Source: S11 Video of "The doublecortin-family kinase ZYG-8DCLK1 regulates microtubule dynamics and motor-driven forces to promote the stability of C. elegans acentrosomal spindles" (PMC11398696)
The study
The authors remove ZYG-8, a microtubule-associated protein with a microtubule-binding doublecortin domain and a kinase domain, from C. elegans oocytes and examine the meiotic spindle, which forms without centrosomes. ZYG-8 carries a GFP::degron tag, so auxin triggers its degradation in the germ line.

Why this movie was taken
It is part of a fluorescence recovery after photobleaching (FRAP) experiment on spindle tubulin. Worms spent 18 hours on auxin plates to deplete ZYG-8; oocytes were then dissected into medium and filmed at once on a spinning disk confocal. A companion movie shows the same strain without auxin. One panel, one colour: GFP::tubulin (green) marks the spindle; GFP-tagged ZYG-8 is reported to be undetectable at the live-imaging settings. A 405 nm laser bleached a small region near one spindle pole. Three frames precede bleaching, at time 0. The printed clock (min:sec) runs from -00:01 to 00:58. Many file frames are duplicates. Scale bar 5 µm.

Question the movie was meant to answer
How does the GFP::tubulin signal in the bleached pole region behave over time after bleaching, in an oocyte depleted of ZYG-8?

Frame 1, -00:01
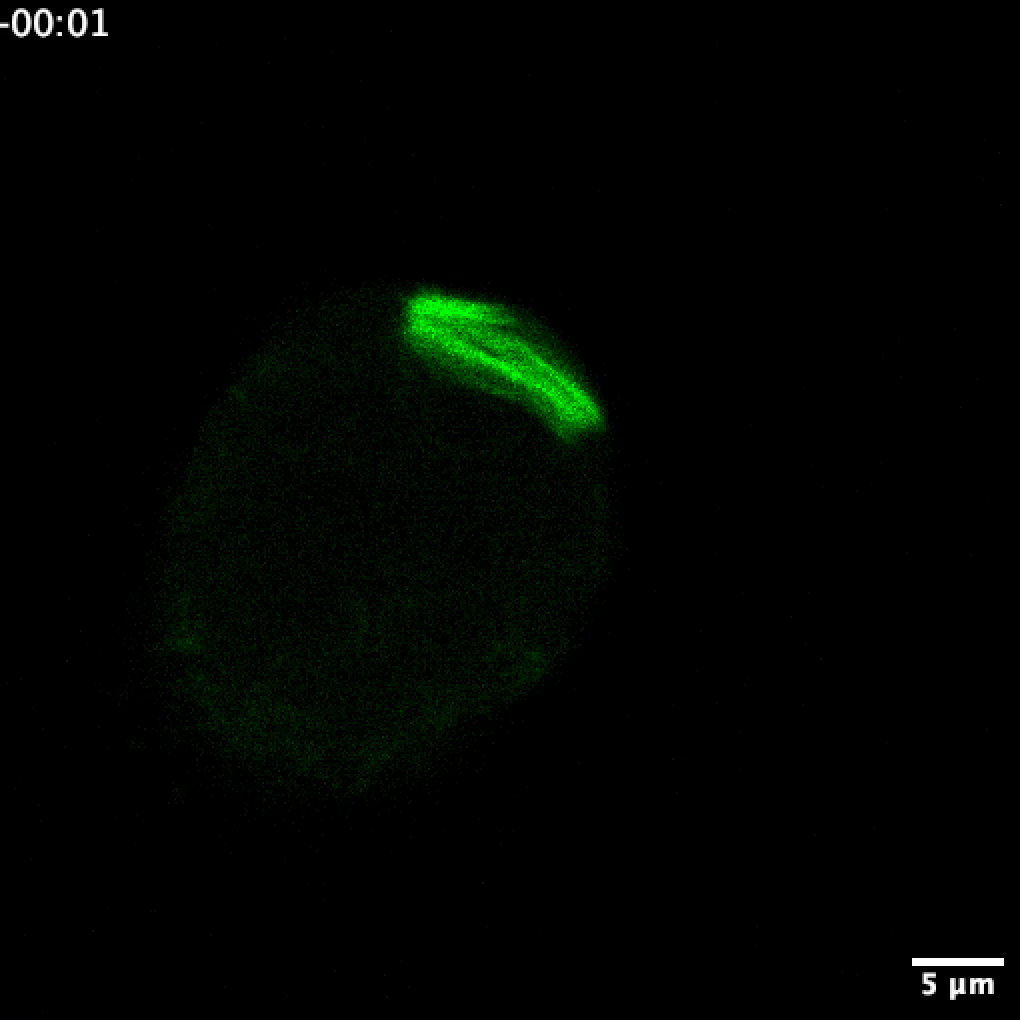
The oocyte is holding a bipolar meiotic spindle built without centrosomes: microtubules nucleate around the chromosomes, and motors and crosslinkers sort them into bundles and gather their ends into two poles. In other work on worm oocytes, these spindles consist of many short, overlapping microtubules that constantly exchange tubulin with the cytoplasm and can also slide. ZYG-8, which binds microtubules through its doublecortin domain and also carries a kinase domain, has been depleted here with auxin, so the test is how the remaining machinery handles tubulin turnover and movement. Bleaching a patch near one pole will mark those microtubules; signal could return by exchange with soluble tubulin or by transport of unbleached microtubules into the patch.

Before the bleach, GFP::tubulin is concentrated in the spindle, with only a faint soluble pool in the cytoplasm. The spindle lies along the cortex and bows with it, spanning roughly 12 µm, and separate bundles run nearly pole to pole. Its ends are broad rather than tapered, and darker lanes between bundles probably hold chromosomes, which are unlabelled. The length and curvature might reflect loss of restraint on outward sliding without ZYG-8, but a single frame cannot exclude anaphase elongation or pressure from the cortex.

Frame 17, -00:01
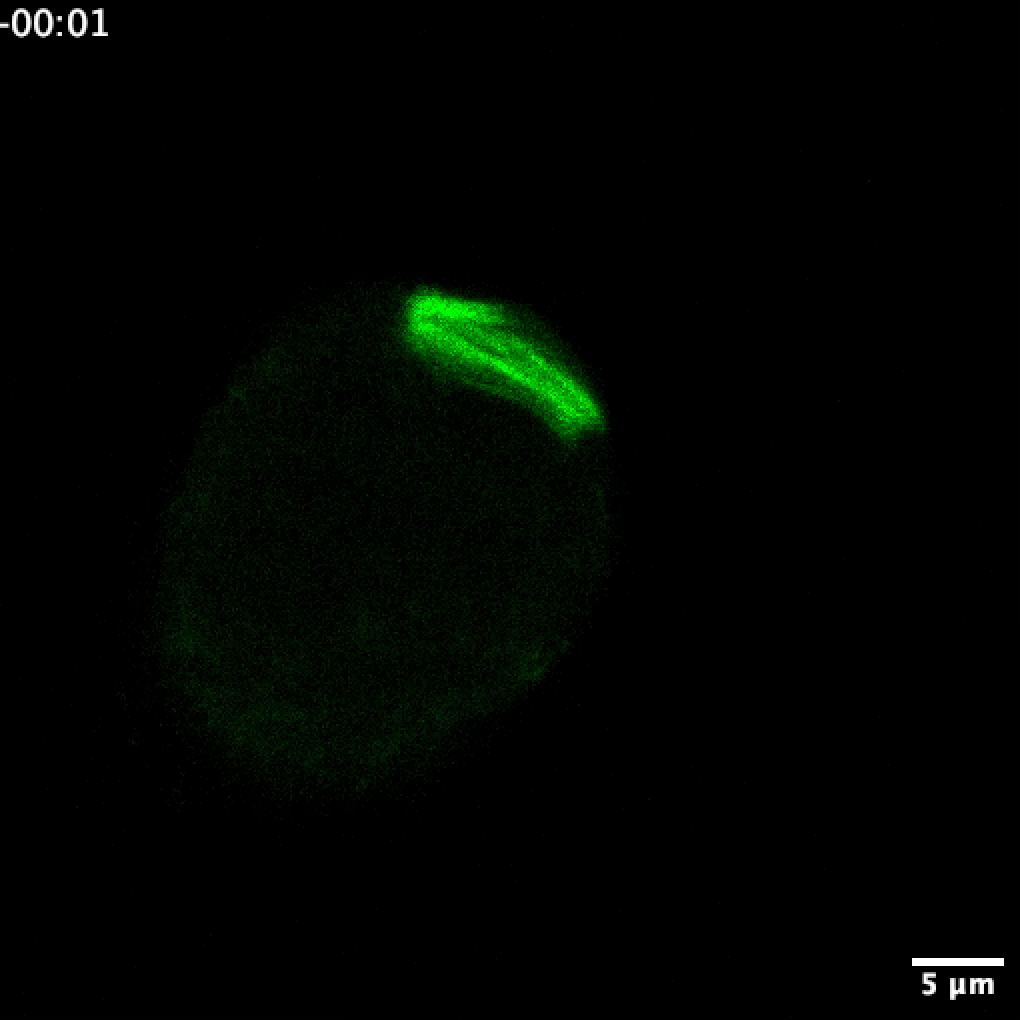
The spindle did not visibly change: both poles keep their places against the cortex, the same long bundles run between them, and GFP::tubulin stays about as concentrated at each end, with only small flickers along the bundles that are no larger than image noise. This gives the pre-bleach baseline. Without ZYG-8 the structure is not collapsing or sliding apart fast enough to see over this very short span, so a sudden loss of signal at one pole can be credited to the laser.

A constant outline does not mean still microtubules. Tubulin can be joining and leaving, and microtubules can be sliding, with gains and losses balanced so that the total stays the same; only a bleached mark can expose that traffic. The interval, within the same clock second, is also too short to decide whether the spindle is slowly elongating, so the anaphase question remains open.

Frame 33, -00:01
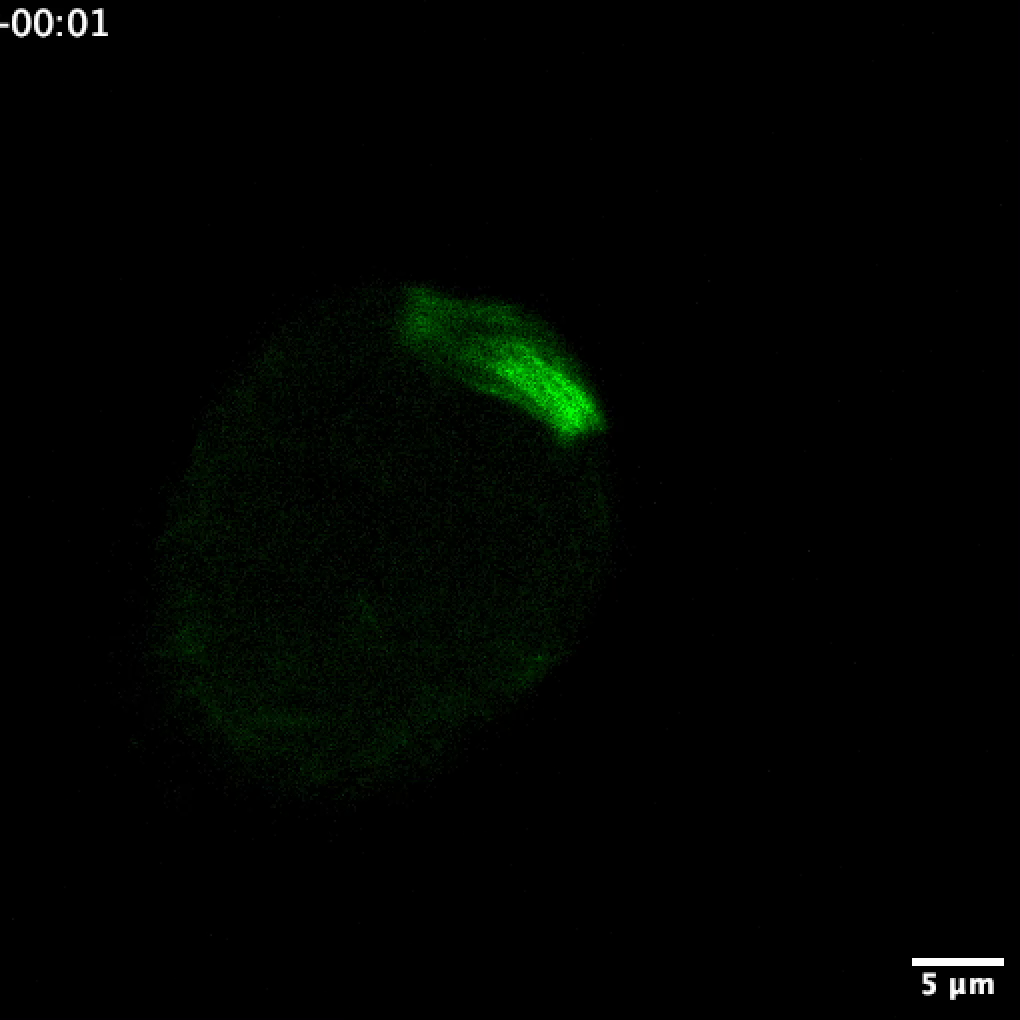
The spindle now carries its mark: the laser has destroyed the fluorescence of most GFP::tubulin in one pole and its adjoining half, while the opposite half stays bright. The drop is abrupt and local, so it is photobleaching rather than depolymerisation. It came while the clock still reads -00:01, leaving time zero uncertain by about a second.

The microtubules themselves are probably intact. The bleached pole is still visible as a dim, broad end in nearly its original place against the cortex, faint bundles link it to the bright half, and the spindle has not buckled or shortened, which argues against the laser severing it.

The dimmest stretch lies just inside the pole, with more signal left at the tip. That remnant is probably incompletely bleached or out-of-focus tubulin, though very fast exchange is possible. Uniform refilling would point to exchange with soluble tubulin; a bright edge advancing poleward would point to sliding or flux.

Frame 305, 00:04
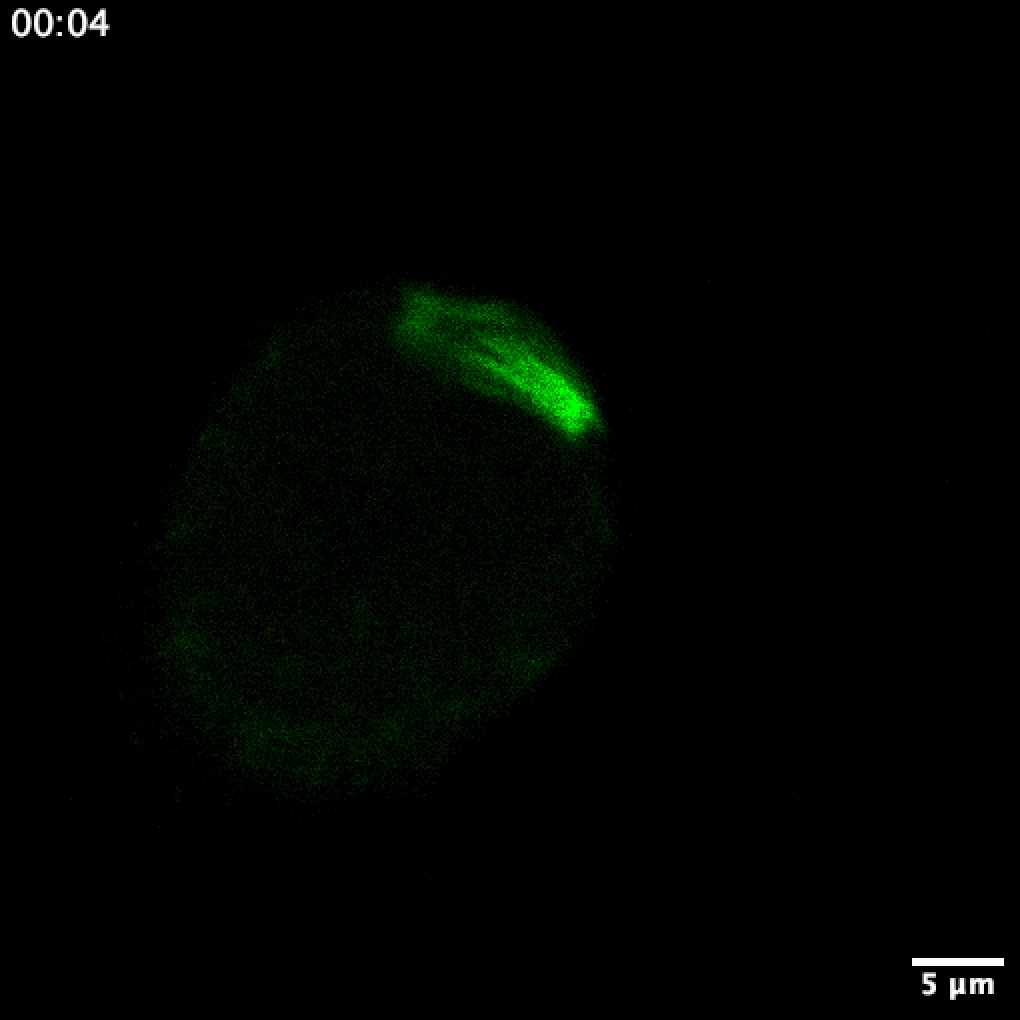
The spindle has begun to blur its bleach mark within about five seconds, which suggests that tubulin is already being exchanged or microtubules are moving. The blunt boundary has broken into separate streaks of GFP::tubulin reaching up to about 1 µm from the bright half into the bleached half, and the bleached pole looks slightly brighter. The bleached half is still clearly dimmer, so recovery is only beginning.

The streaks follow existing bundles, as expected if unbleached microtubules slide poleward. The pace is plausible for that: bleach marks near the poles of worm metaphase spindles with normal ZYG-8 have been seen moving poleward at about 8.5 µm per minute, or roughly 0.7 µm in five seconds (PMC8225387). The darkest part of the mark has itself edged poleward by a few tenths of a micrometre. The slight gain at the far pole instead fits soluble tubulin joining microtubules there, so both routes probably contribute. A small focus shift could also sharpen the streaks.

The bundles still span the bleached half and the spindle keeps its shape, supporting bleaching rather than severing.

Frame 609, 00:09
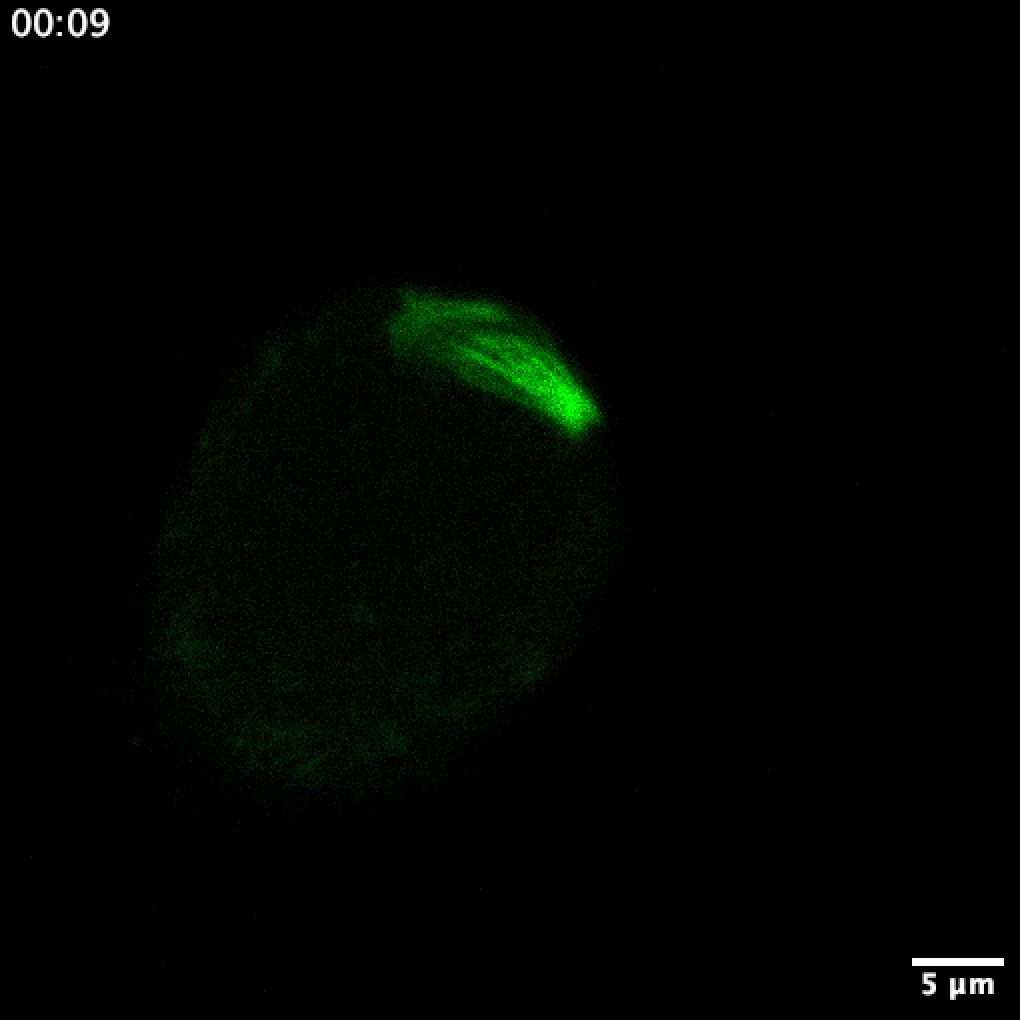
The spindle is carrying unbleached tubulin farther along its bundles into the bleached half, while the bleached pole itself refills little. The streaks of GFP::tubulin nearest the cytoplasm have lengthened poleward by about 1 µm, and the cortical bundle has brightened at the end nearest the midspindle. The darkest part of the mark has also shifted poleward, by more than 1 µm since the bleach, or roughly 0.15 µm per second.

Exchange with soluble tubulin alone should raise the signal throughout the bleached half. A dark mark and a bright edge that both travel poleward fit microtubules moving outward along the bundles better, at about the pace reported for worm spindles with normal ZYG-8. Exchange that happens to be faster near the midspindle could look similar.

The bleached pole has also edged outward gradually, by roughly 0.3 µm. This may be slow elongation driven by outward-sliding motors, a force ZYG-8 might normally help restrain. Returning signal at a dim edge could mimic it, and anaphase remains possible. The mark remains obvious after about nine seconds, so replacement is far from complete.

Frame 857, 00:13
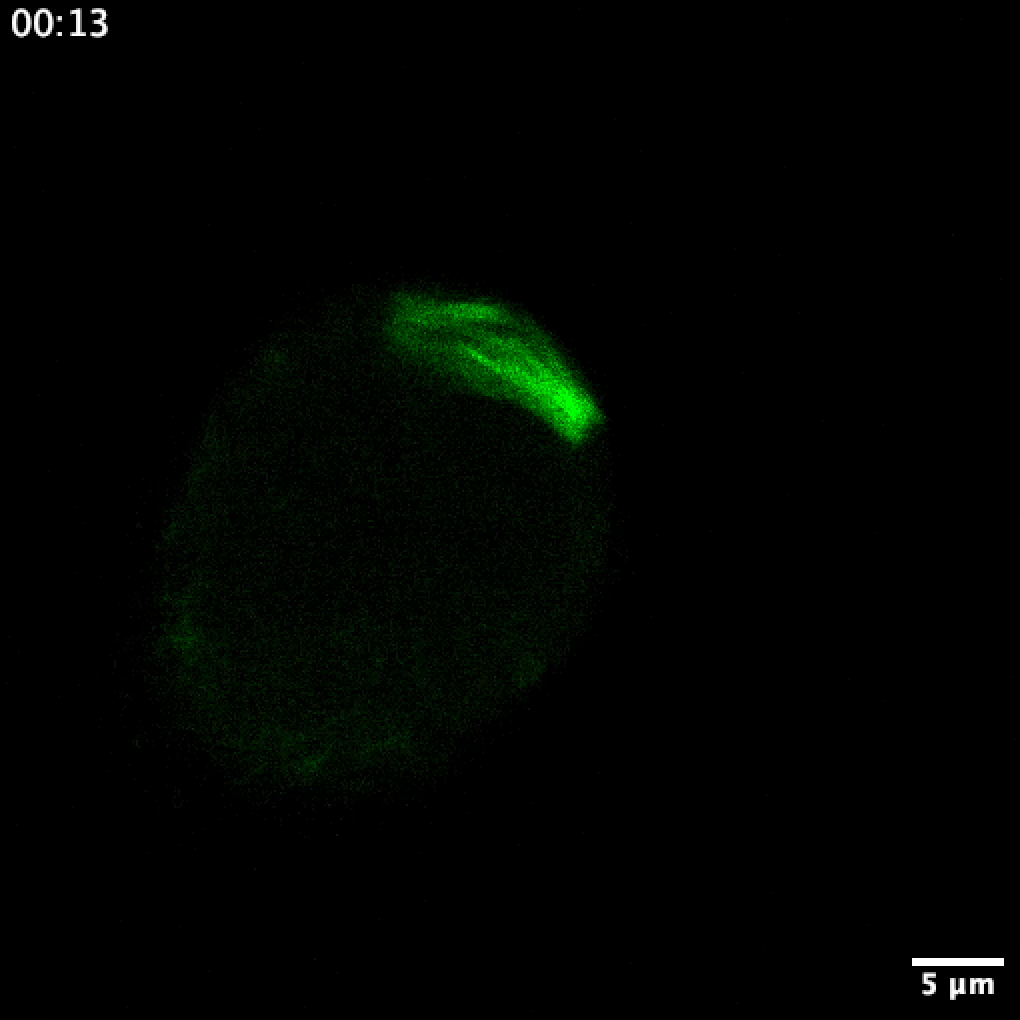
The spindle is refilling its bleached half from the midspindle toward the pole, at different paces in different bundles. GFP::tubulin has risen strongly in the cortical bundle, first at the end nearest the midspindle, and that bright stretch now reaches more than a micrometre nearer the pole. Its brightest point has moved poleward by a few tenths of a micrometre. The streak nearest the cytoplasm still ends at about the same point, and the one beside it is less distinct.

The advance along the cortical bundle supports microtubules moving poleward, with soluble tubulin joining as they go. The stalled streak shows that the movement is not uniform, or that this bundle has shifted in focus.

The bleached pole has gained little and is still far dimmer than the opposite pole after about 13 seconds, so most of its tubulin has not been replaced.

The bright pole has splayed slightly wider, and the bleached end lies one to two tenths of a micrometre farther out. Slow elongation remains possible, but this could also be tilt or drift.

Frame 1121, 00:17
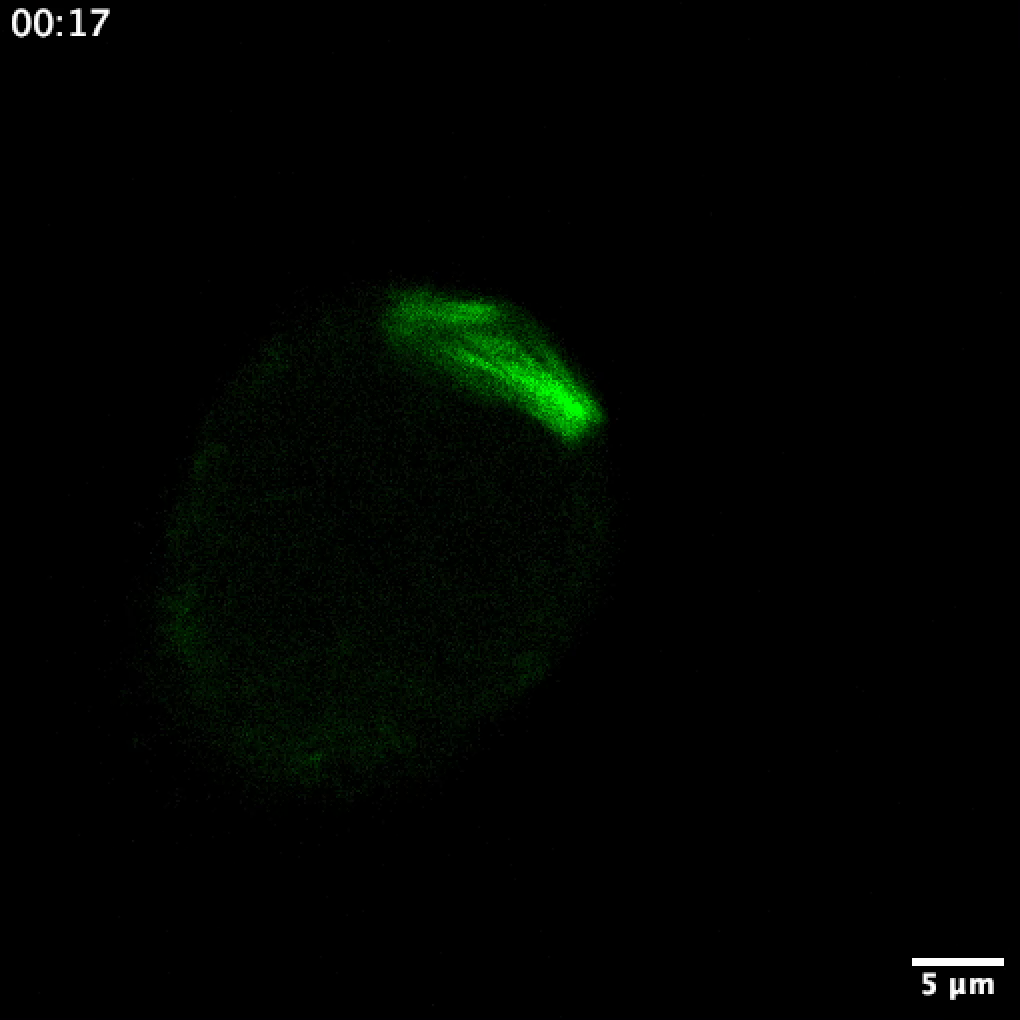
The spindle keeps moving and replacing tubulin in the bleached half: the cortical bundle's bright stretch now reaches nearly 1 µm nearer the pole, and its inner end has also shifted poleward by about 0.2 µm. A stretch whose two ends both move toward the pole fits transport of unbleached microtubules better than soluble tubulin joining in place alone, although the slower gain across the whole bleached half points to some exchange too. The streak nearest the cytoplasm reaches a few tenths of a micrometre farther and is more diffuse. After about 17 seconds the half as a whole has regained a little under half of what it lost relative to its partner, but the bleached pole's tip is still about half as bright as the opposite one.

In the unbleached half, the outermost bundle has become more distinct from the inner ones across a darker lane. Bundles may be shifting sideways, perhaps around unlabelled chromosomes, although a slight tilt or focus change could also reveal the gap. The bleached pole has moved outward by another 0.2 µm while its partner stays put, a small step in the same direction as before.

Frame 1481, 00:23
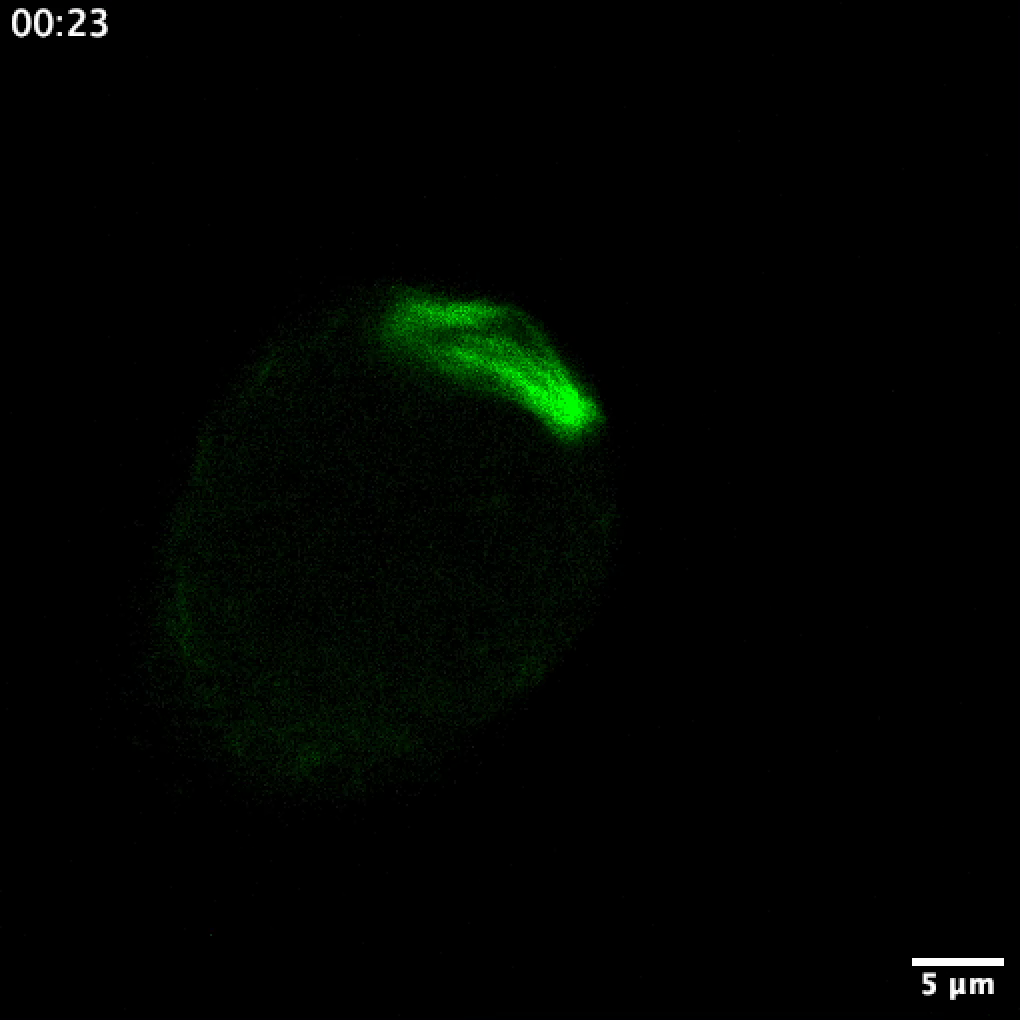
The spindle continues to regain tubulin unevenly in its bleached half, now more clearly toward the pole. The cortical bundle's bright stretch has moved as a whole: its brightest point lies about 1 µm nearer the bleached tip, and its inner end has followed by about 0.3 µm. That again fits unbleached microtubules being carried poleward, with exchange adding signal along the way. The sharp tip of the streak nearest the cytoplasm has barely advanced, but the dim zone around it has filled in. At 23 seconds the bleached half has made up about half of its deficit relative to its partner, while the pole's tip is still much dimmer than the opposite tip.

The spindle has also bowed more: bundles in the unbleached half have gone from nearly straight to curved, and a faint outer bundle now arches along the cortex across a dark lane. Microtubules still growing or pushing outward between constrained ends could bend this way, but so could oocyte deformation or a slight tilt. The bleached pole has edged out by about 0.3 µm while the opposite pole holds its place, so slow one-sided elongation is becoming more likely.

